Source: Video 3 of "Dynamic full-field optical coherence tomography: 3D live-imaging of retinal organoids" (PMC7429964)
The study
The authors develop dynamic full-field optical coherence tomography (D-FFOCT), a label-free method, and use it to image living retinal organoids grown from human induced pluripotent stem cells.

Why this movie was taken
To follow one whole organoid over time in a single optical plane. The supplement describes a day-29 (D29) organoid, one image per minute for about three hours; the main text describes Video 3 differently (a D28 organoid beside a D29 one), but the frames show a single panel, so D29 is likely, not certain. No dye is used. Each image is computed from fluctuations in back-scattered light (typically 512 camera frames at 100 Hz), linked to movement inside cells. Hue is mean fluctuation speed, blue (slow) through green to red (fast); brightness is fluctuation amplitude; dull colour means a broad mix of frequencies, as in noise. The printed clock runs from 0 to 175 min. Scale bar 50 µm, seen in the last frame. Imaging depth is not stated for this movie.

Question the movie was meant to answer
How do the shape, arrangement and internal activity of cells in different parts of the organoid behave over three hours?

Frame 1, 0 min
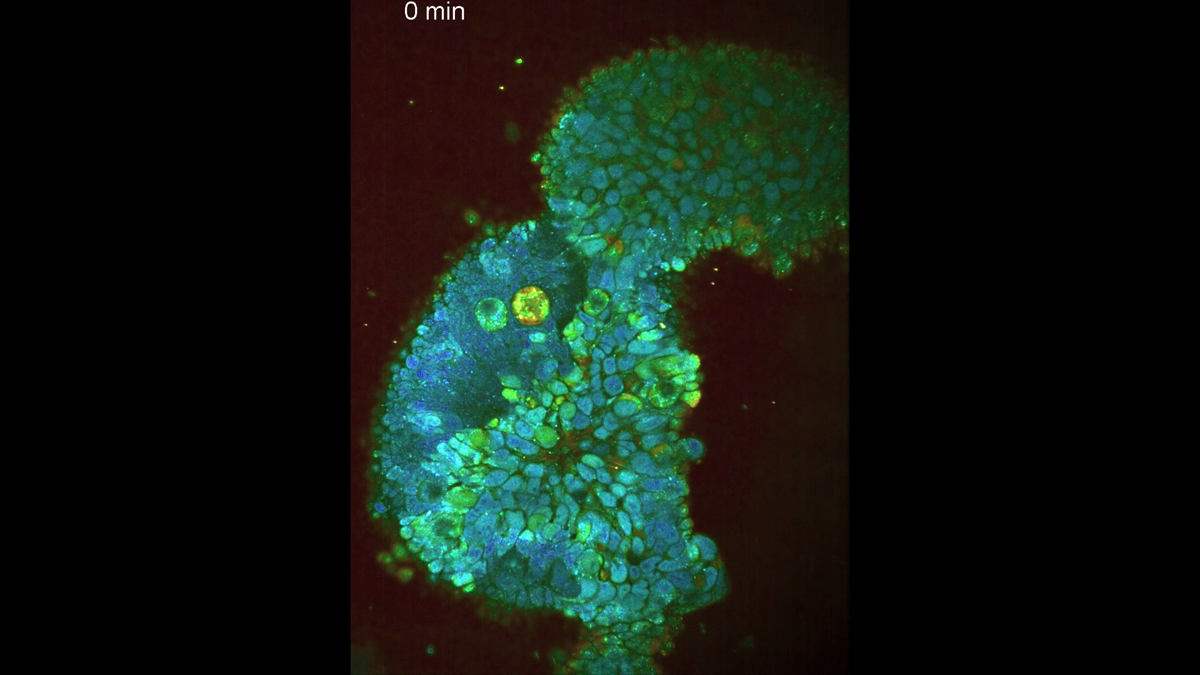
This is a living retinal organoid, an early human retina built by iPSC-derived cells, probably at day 29. In other organoids of this age, dividing retinal progenitors dominate and form a neuroepithelium at the periphery (PMC10539404), and the first neurons, mainly ganglion cells, are being born. Contrast here comes from motion inside cells: organelles such as mitochondria and vesicles, driven by motors, cytoskeleton and diffusion, make scattered light fluctuate. The movie will test whether shape, packing and this activity change together over three hours.

The tissue is already regionalised. Small profiles, only about 4 µm across, crowd the outer edge of the lower lobe. They are probably the ends of tall columnar progenitors cut across, rather than a layer of separate small cells. They border an inner band with weak, slow, finely streaked signal, perhaps the processes of such cells or matrix with few cell bodies. Beyond it, larger oval and elongated cells pack more loosely, some pointing toward a common centre like a rosette, and their activity varies from neighbour to neighbour. The adjoining lobe holds more uniform rounded profiles with slower, weaker dynamics, though its outer part may simply return less signal.

Within the weak band sit two large, round, granular bodies, one fluctuating much faster than its surroundings. They could be stressed or dying cells with agitated contents, or, less likely given their size, rounded mitotic cells; one frame cannot decide. Rounded cells also protrude from the organoid's margin, possibly being shed.

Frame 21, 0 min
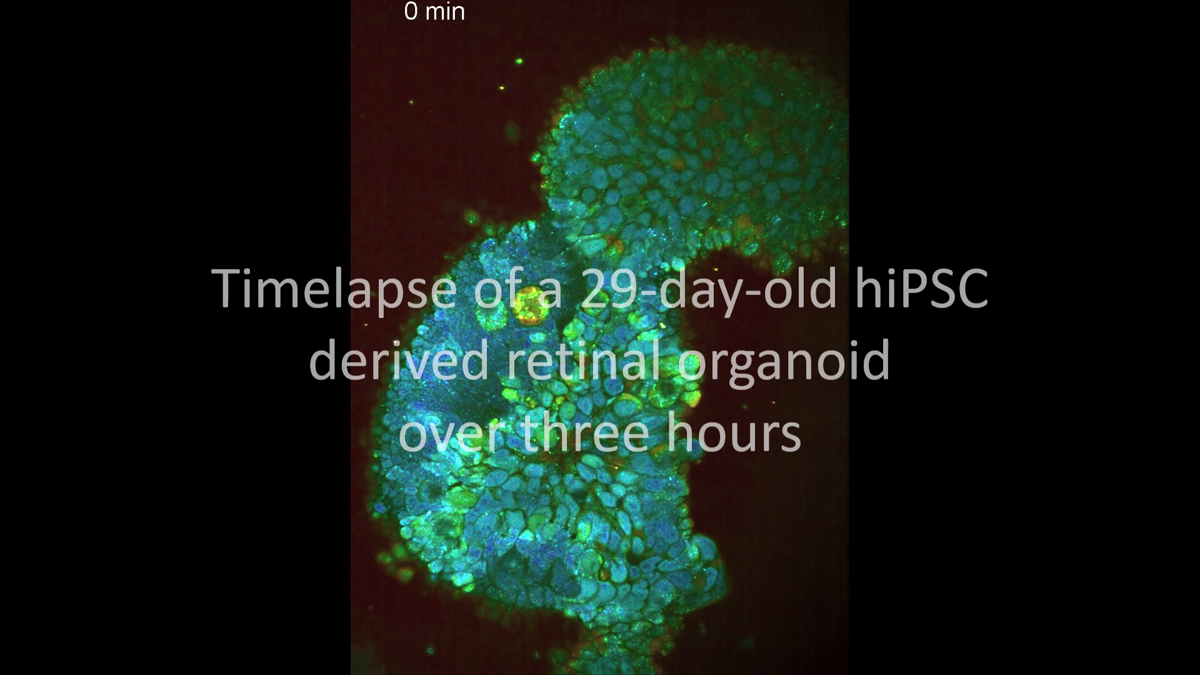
The organoid has not advanced in time: the clock stays at 0 min and every cell, including the two large granular bodies and the rounded cells at the margin, keeps the same place, shape and activity. This is one held image, so the stillness says nothing about how stable the tissue is. The title does settle the age, naming a 29-day-old hiPSC-derived retinal organoid, so the earlier "probably day 29" can now be taken as day 29.

The differences in activity between neighbouring cells still come from a single measurement of about five seconds of intracellular motion. They could mark lasting differences in cell state, such as progenitor versus young neuron or healthy versus stressed cell, or brief phases that each cell passes through. Only later time points can separate these.

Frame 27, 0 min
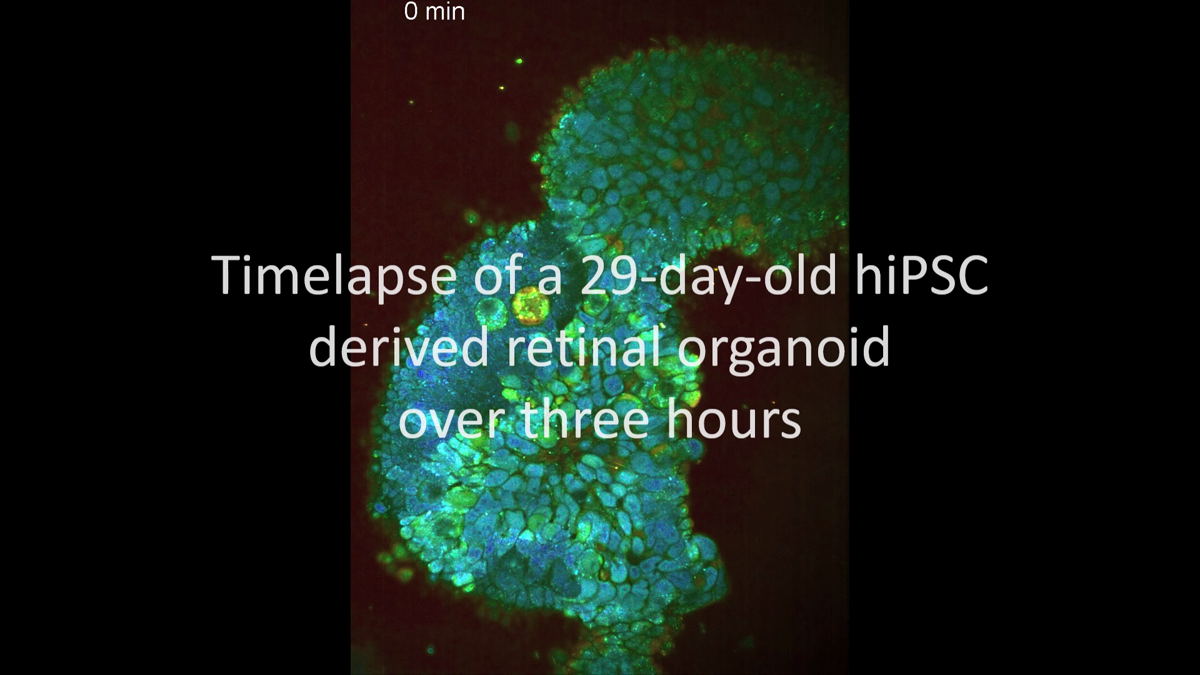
The organoid has still not moved on in time: the clock reads 0 min and every cell holds its place, shape and activity, so this remains the same held measurement and says nothing about stability.

With the title no longer covering them, the two large granular bodies in the weak band can be compared. The slower one has a granular, active rim around a darker, quieter core, while the faster one is agitated through most of its width. The rim could be organelle-rich cytoplasm around a large nucleus or a fluid-filled vacuole, which would fit a swollen, stressed cell. The faster body may be a similar cell at a later stage of breakdown, but a different optical cut through the same kind of cell could also hide its core. Whether the slower body comes to resemble the faster one would test this.

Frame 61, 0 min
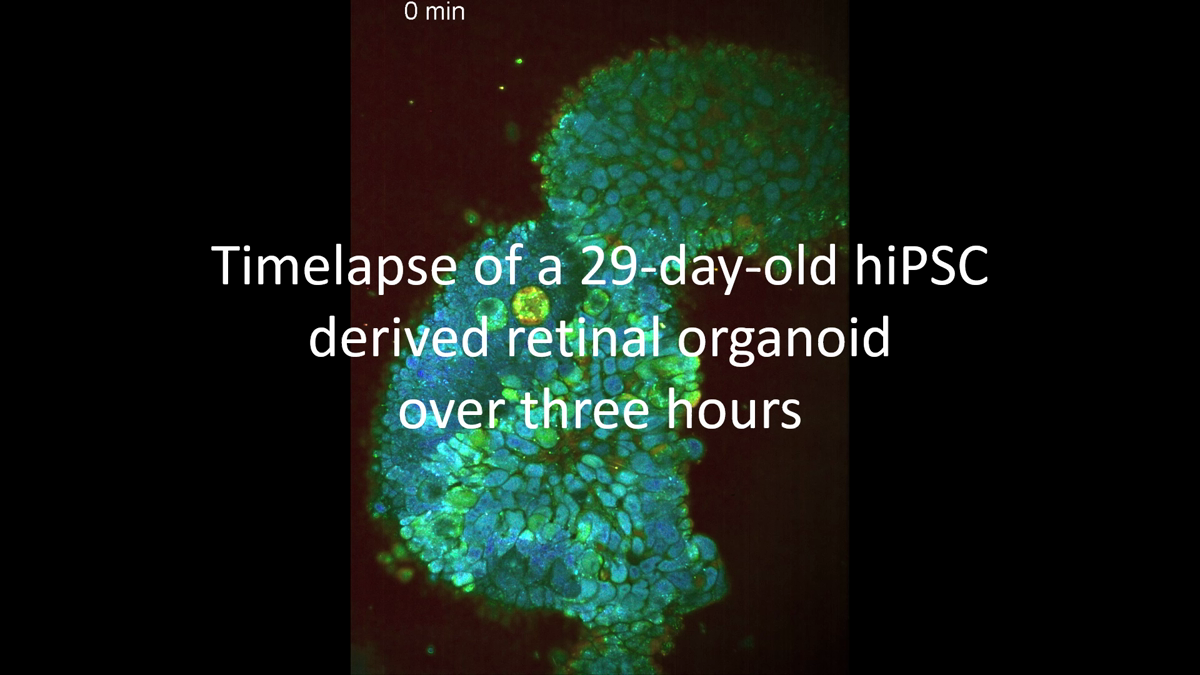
The organoid has not advanced: the clock still reads 0 min and every cell keeps its place, shape and activity, so this is the same held measurement and tells us nothing new about change over time.

The margin of the lower lobe, on the side away from the weak band, does add a useful comparison. Several bulging cells there fluctuate strongly and quickly, whereas a rounded cell protruding a little further along has a slow interior much like the cells within the tissue. A rounded, protruding shape therefore does not go with one level of activity, which weakens the idea that all protruding cells are being shed or dying. Some may simply be healthy surface cells with little contact on their free side, while the fast ones may be stressed or metabolically more active. Whether any of them detaches, or changes its speed, should help separate these possibilities.

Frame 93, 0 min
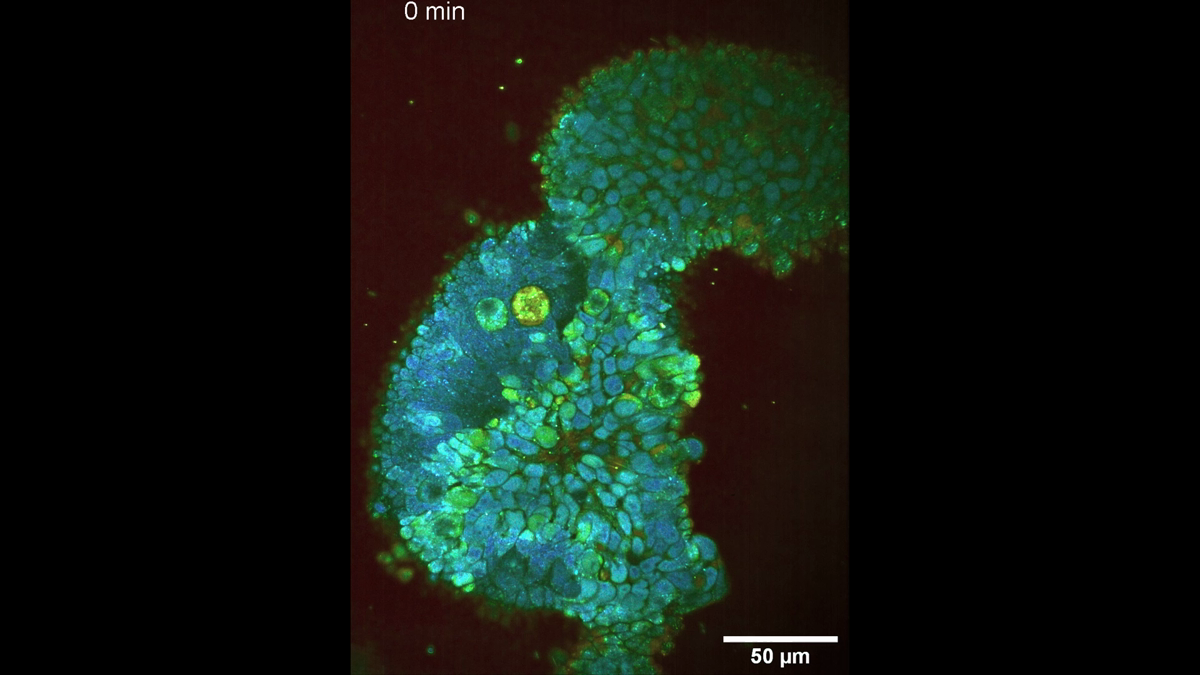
The organoid has not moved on in time. The clock still reads 0 min and every cell keeps its place, shape and activity, so this says nothing about stability.

The scale bar and the uncovered tissue do sharpen the baseline. The two granular bodies measure roughly 14 and 17 µm across, against about 5-9 µm for most neighbouring cell profiles. Doubling a sphere's volume widens it by only about a quarter, so mitotic rounding alone would not easily explain them. Swelling, fusion or engulfment of other cells fits better, though elongated neighbours cut crosswise would look deceptively small.

The slower body is also not unique: similar rounded profiles, with an active rim around a quiet core, lie near the junction of the lobes and among the fast cells at the margin. This state may therefore arise in several places. In the loosely packed region, cells converge on a weak, noise-like centre that could be a small rosette lumen.

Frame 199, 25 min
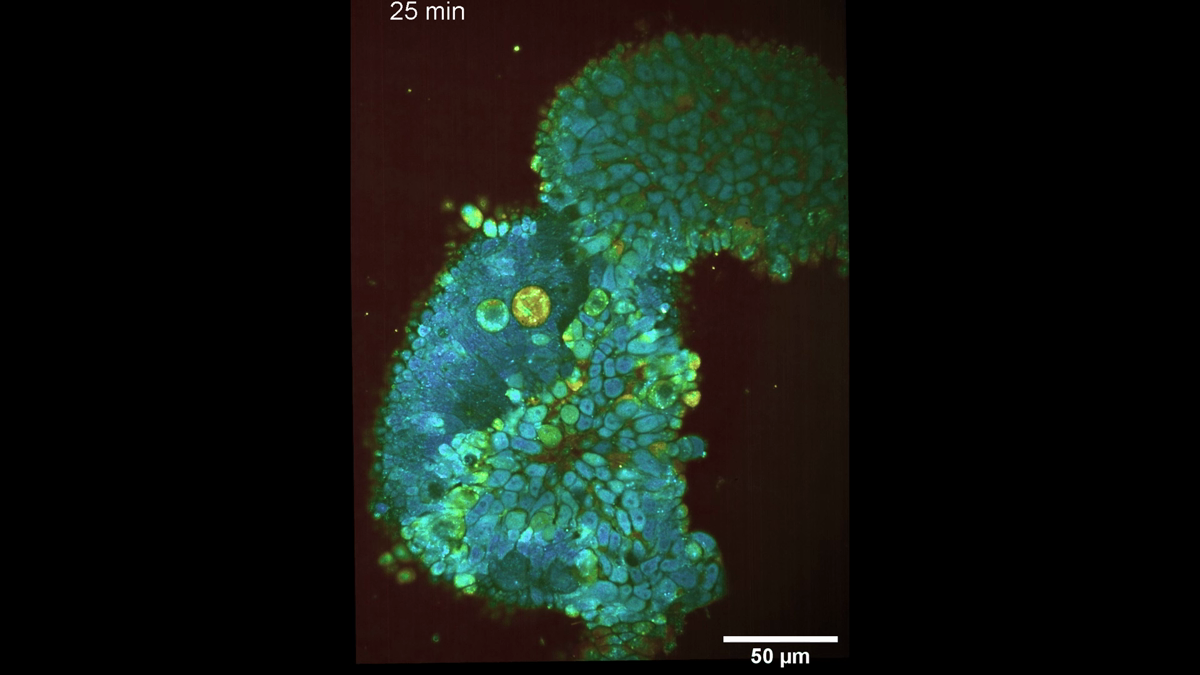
Over these 25 minutes the organoid keeps its lobes, inner band and rosette-like packing, while the cells cut by the plane gradually change, so some of the apparent change in activity is a change of view. In the loosely packed region, the cell pattern loses about as much likeness as a depth step of 1-2 µm produces in the D28 organoid's stack from the same study. The two large granular bodies stay in place, the slower at about 14 µm and the faster gaining less than 1 µm, to about 18. The faster one's granules keep rearranging and its fluctuations shift faster or broader, but the slower one keeps its quiet core, so it is not yet converging on its neighbour. Both look like persistent states rather than brief phases, and neither divides. In other organoids of about this age, a progenitor passed from prometaphase to telophase in 16 minutes (PMC10539404), so an ordinary mitosis is already unlikely.

At the margin near the lobe junction, a faint, blurred rounded cell sharpens, widens in section and becomes strongly active from about 12 minutes, and others appear beside it without clearly detaching. Sharpening and widening together favour cells entering the plane, though stress-driven organelle motion may add to their brightness. At the weak band's inner border, two fast cells fade or shrink in section while others nearby stay fast. The band's fine streaks still run inward from the edge, favouring aligned cell processes.

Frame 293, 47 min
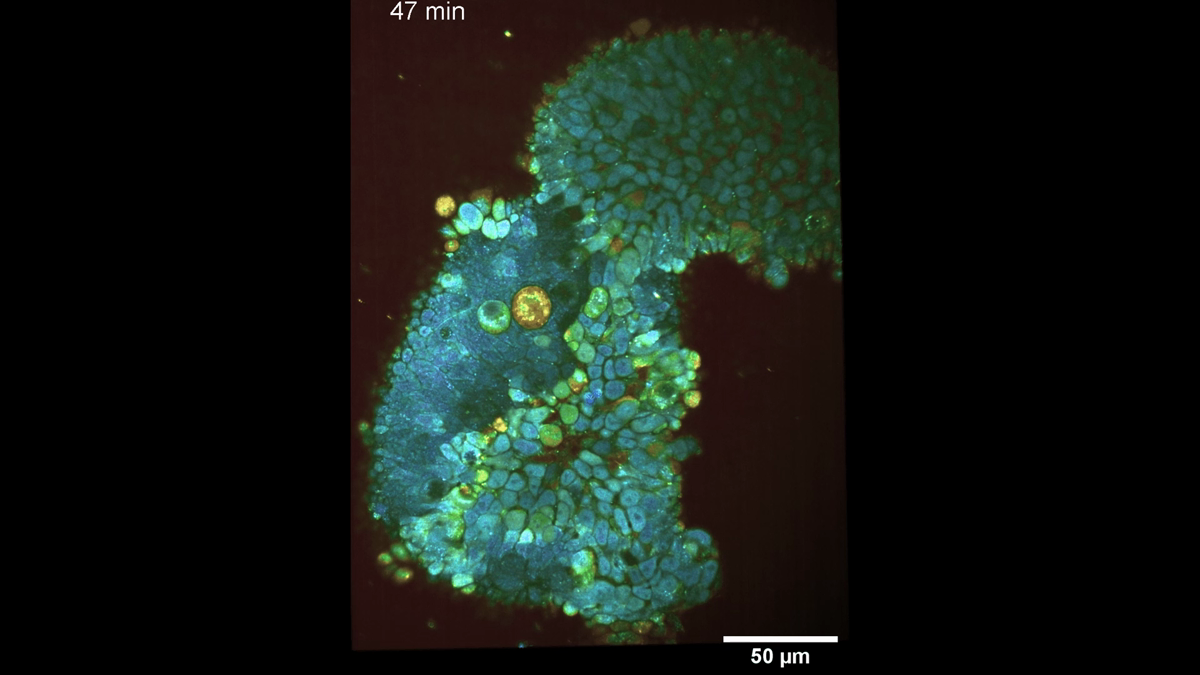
The organoid keeps its overall layout, while stressed or dying-looking cells become more conspicuous at two tissue borders. Beside the lobe junction, a faint rounded profile just outside the margin becomes a distinct, granular, fast-fluctuating body by about 43 minutes. In an older retinal organoid, speckled, strongly fluctuating cells have been read as dying (PMC10539404), so this could be a shed cell breaking down. Its slow sharpening in one place fits entry into the plane equally well. Its attached neighbours instead show strong but slower activity, so margin cells still do not share one state. Along the weak band's inner border, small fast bodies appear by about 36 minutes and persist to 47, possibly apoptotic fragments or newly stressed cells.

The larger granular body shifts further toward fast fluctuations and widens only slightly in section, from about 18 to 18.5 µm. Its granules draw away from its rim toward the centre, either by moving there or because the plane now cuts nearer the cell's middle. Its neighbour keeps a quiet core, off-centre within an active crescent, so the two are still not converging. Some protruding cells fade and the gap between lobes changes outline, so movement through the optical plane probably explains part of this turnover.

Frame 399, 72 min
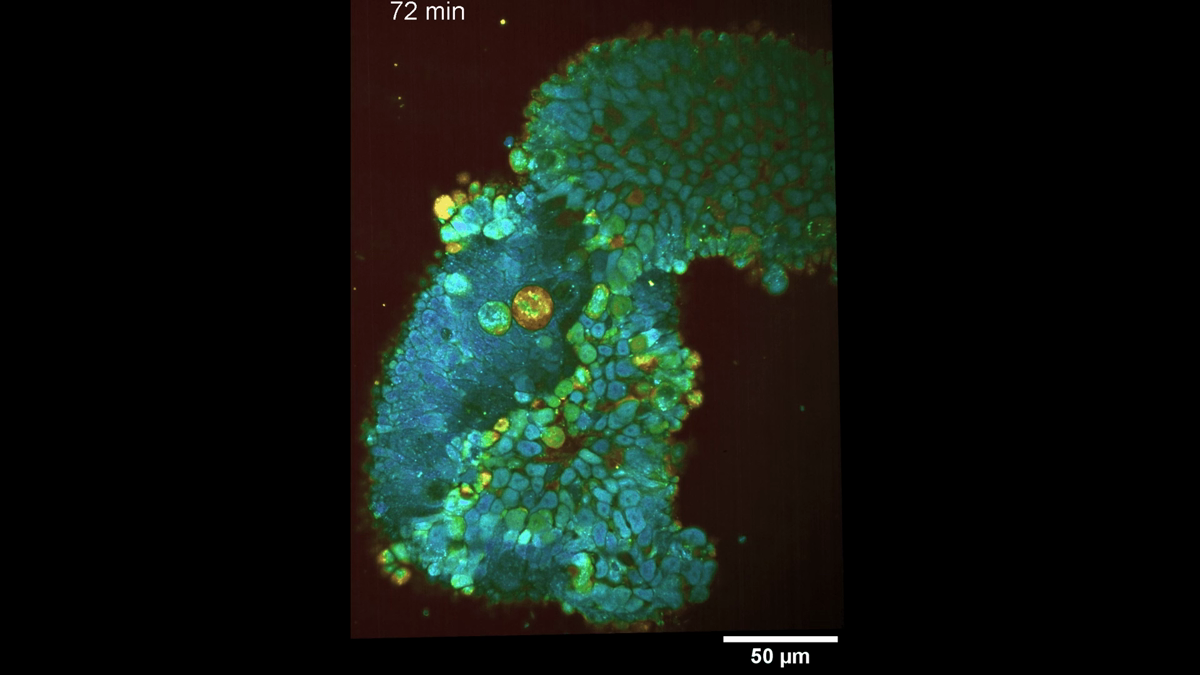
The two large granular bodies begin to look more alike. By 72 minutes, the slower one's quiet core has largely filled with fluctuating granules, and fast motion edges part of its rim. The faster one widens in section from about 18.5 to 19.7 µm, and its granules gather further inside a more uniform, fast outer zone. A vacuole or nucleus may be losing its separation from the cytoplasm as organelles redistribute, and the faster cell may be swelling. However, both changes would also follow if the plane slid toward the middle of one cell and off the core of the other.

At the lobe junction, the fast-fluctuating body brightens by about 55 minutes and then stays against its neighbours, with more small fast bodies appearing beside it. It is not visibly released, which weakens the idea of shedding. Across the gap, a rounded active cell and, behind it, a larger profile with a quiet core emerge at the upper lobe's tip. Another rounded, granular cell enlarges in section at the lower lobe's outer edge and stays active. So many profiles widening together favour tissue moving through the plane over cells swelling independently. The chain of fast cells along the weak band's inner border persists, favouring sustained local stress or death over brief bursts.

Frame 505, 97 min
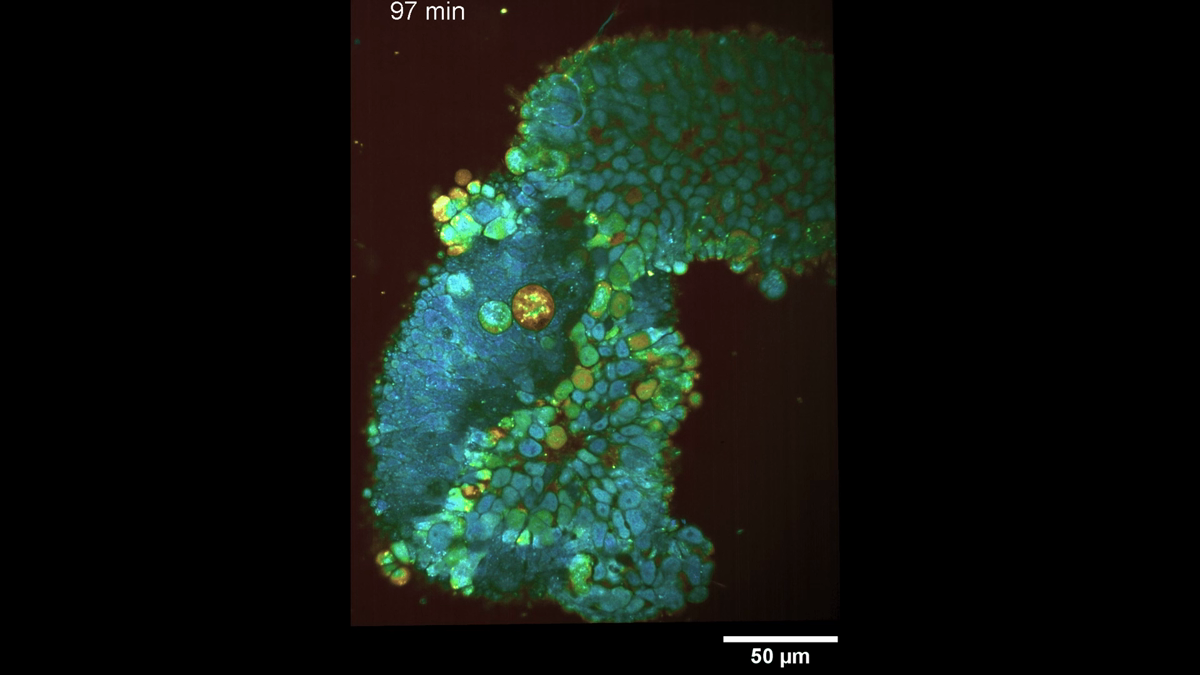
Several cells of the loosely packed region show a smooth, fast-fluctuating state, reached one at a time. On the weak band's inner border, a cell with granular, slower contents turns smooth and fast between about 80 and 95 minutes. Near the opposite margin, a polygonal cell shifts gradually the same way, while a third, already fast, widens in section as it comes into view. All three remain so at 97. They resemble the cell beside the rosette-like centre. In the same study's D28 movie, the authors label a similar smooth cell, shifting gradually to faster motion, as cell death; that label rests on appearance. Enlarged, round, fast-fluctuating progenitors near a lumen have also been read as mitotic (PMC10539404), but the cell at the rosette-like centre has kept this state far too long for an ordinary division. Loosened cytoplasm in stressed or dying cells is therefore a better guess.

The larger granular body's outer zone becomes duller and more even while granules cluster centrally. Its neighbour stays slower, but its core is now completely filled with granules. At the upper lobe's tip, a second large profile, about 16 µm across with an active rim around a quiet centre, becomes clear, probably as the plane reaches it.

Some small fast bodies along the weak band fade, so that chain is less persistent than it seemed.

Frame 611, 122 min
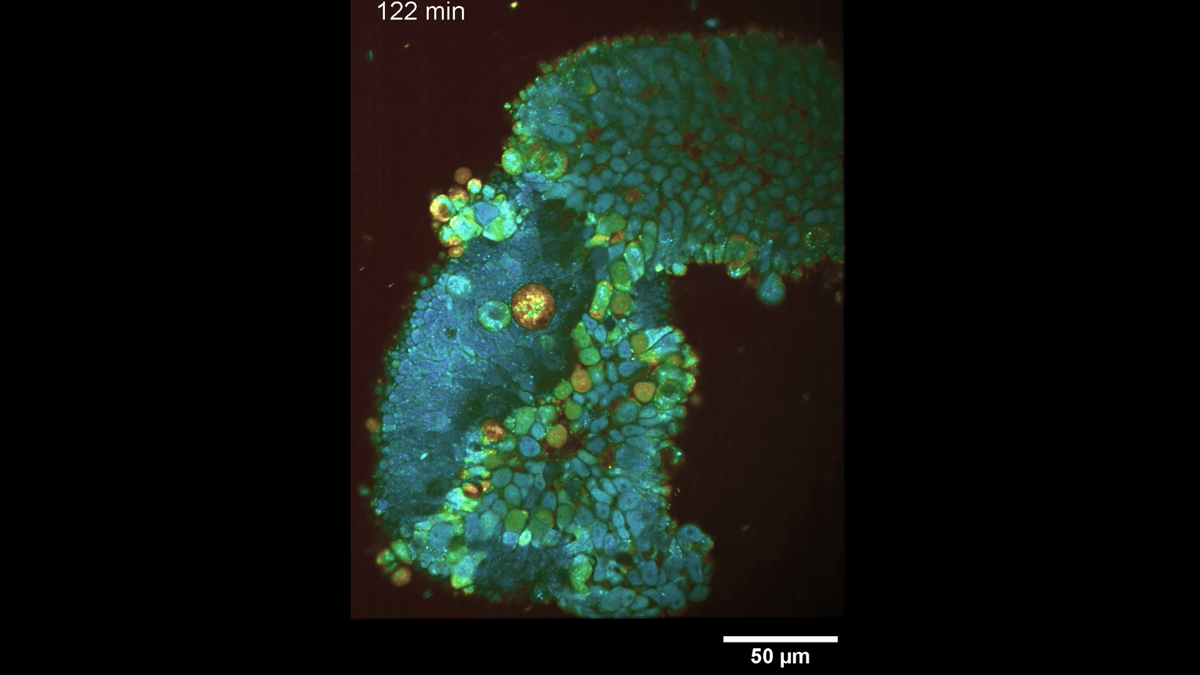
The two large granular bodies diverge again. In the slower one, the granule-filled core starts to clear at about 105 minutes and is distinctly quiet by about 119, inside a slower, active rim. The earlier filling was therefore reversible or came from a changed optical cut, and does not show the two following one path of breakdown. The faster body stays close to 20 µm across while its granules form a tighter central cluster within a smooth, fast outer zone. Organelles may be gathering inward, but a cut nearer the cell's middle would look similar.

On the weak band's inner border, a small fast body grows in section from about 8 to 10.5 µm and becomes round and granular by 122. It could be a dying cell swelling and rounding, or one the plane is now cutting near its widest point.

At the lobe junction, the outermost fast body opens a dark core by about 106 minutes and keeps it, bordered by a fast crescent. A swelling vacuole could displace its organelles this way, yet it stays attached. Most smooth, fast cells in the loosely packed region keep that state without visibly spreading it to all their neighbours, although the polygonal one near the margin is slowing again. Clearer outlines along the lower lobe's outer edge may reflect drift through focus.

